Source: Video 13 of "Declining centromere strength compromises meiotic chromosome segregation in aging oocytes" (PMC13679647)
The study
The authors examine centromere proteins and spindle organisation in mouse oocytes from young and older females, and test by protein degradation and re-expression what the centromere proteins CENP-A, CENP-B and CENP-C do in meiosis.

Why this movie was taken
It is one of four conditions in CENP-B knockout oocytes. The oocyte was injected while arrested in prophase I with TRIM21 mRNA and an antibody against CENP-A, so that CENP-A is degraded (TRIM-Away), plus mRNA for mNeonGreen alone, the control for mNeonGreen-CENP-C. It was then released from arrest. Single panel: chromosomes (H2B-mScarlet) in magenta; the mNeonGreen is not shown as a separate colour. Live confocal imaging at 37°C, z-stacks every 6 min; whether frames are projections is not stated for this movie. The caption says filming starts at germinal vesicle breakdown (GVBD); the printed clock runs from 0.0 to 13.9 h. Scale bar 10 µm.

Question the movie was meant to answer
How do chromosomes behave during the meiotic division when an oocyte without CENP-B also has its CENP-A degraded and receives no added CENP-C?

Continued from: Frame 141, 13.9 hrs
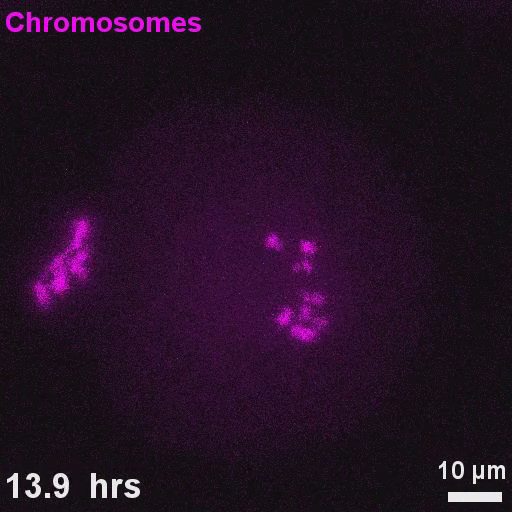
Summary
In this oocyte, CENP-B is absent and CENP-A was targeted for degradation, which should weaken the kinetochores that link chromosomes to spindle microtubules. H2B reports only the chromosomes, so spindle and kinetochore behaviour is inferred.

From 0 to 1.4 h the chromatin resolved into nearly twenty bodies, consistent with paired bivalents. By 3.2 h these formed a prometaphase ring, a step that in other oocytes depends largely on chromosome arms. The ring broke up by 4.1 h. Band-like groupings followed while the group moved about 10 µm toward the cortex, but bivalents kept leaving them, and at least four lay outside the band just before anaphase I.

Anaphase I began at about 6.4 h, and by 6.5 h the chromosomes formed two sets, one in a protrusion that was probably the forming polar body. The sets reached about 27 µm apart by 6.9 h, with laggards on the polar body side. The oocyte set dispersed again by 8.4 h, probably entering meiosis II, then repeatedly gathered, strung out and regrouped until 13.9 h without forming a plate.

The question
The movie partly answers it. Chromosomes individualised and formed a ring, but aligned incompletely (4.1-6.3 h; scattered at 5.3 h). The oocyte still divided them in anaphase I (6.4-6.9 h), with lagging chromosomes visible at 6.9 h. In meiosis II they remained mobile and unaligned (9.9 and 13.9 h), the clearest failure seen here. The study's control that lacks CENP-B but keeps CENP-A made a compact first plate, divided at about 8.7 h and held a second plate, so losing CENP-B alone need not cause these faults.

The first division shows that force-generating machinery remained, perhaps through residual CENP-A or CENP-C, although chromatin without detectable kinetochores can also move poleward in mouse eggs (PMC2664963). The movie cannot show how much protein remained, whether homologues segregated correctly, or whether missing CENP-C caused the failure. In the companion movie with CENP-C added, chromosomes also stayed scattered in both divisions, so that example shows no clear rescue. One oocyte per condition cannot settle this; protein measurements and many oocytes are needed.

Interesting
1. Anaphase I began at 6.4 h despite outliers on both sides, over two hours before the control's. Weakened kinetochores may signal poorly to the spindle checkpoint, but mouse oocytes respond weakly to a few misaligned chromosomes anyway (PMC3898714) and timing varies, so confidence is low. Imaging Mad2 and securin, and challenging the checkpoint with nocodazole, would test this.

2. The meiosis II chromosomes left the polar body region, going from about 25 µm (9.1 h) to 50 µm (11.4 h) from the polar body set and reaching the opposite cortex, and were still about 43 µm away at 13.9 h; the control's stayed about 20 µm away. The movement is clear; poor cortical anchoring of the spindle is only probable. Chromosomes near the cortex normally help organise its actin cap, so scattering could weaken that signal. Imaging tubulin, actin and Arp2/3 would show whether anchoring fails before or after the chromosomes scatter.

3. The oocyte set resolves only about ten bodies, against twenty dyads expected from equal segregation, and both laggards moved toward the polar body set. Yet H2B signal divides nearly evenly, about 46-54% staying in the oocyte after anaphase, so overlap probably explains most of the low count. Small errors of one or a few chromosomes remain possible. Chromosome spreads with centromere labelling would count dyads and chromatids.

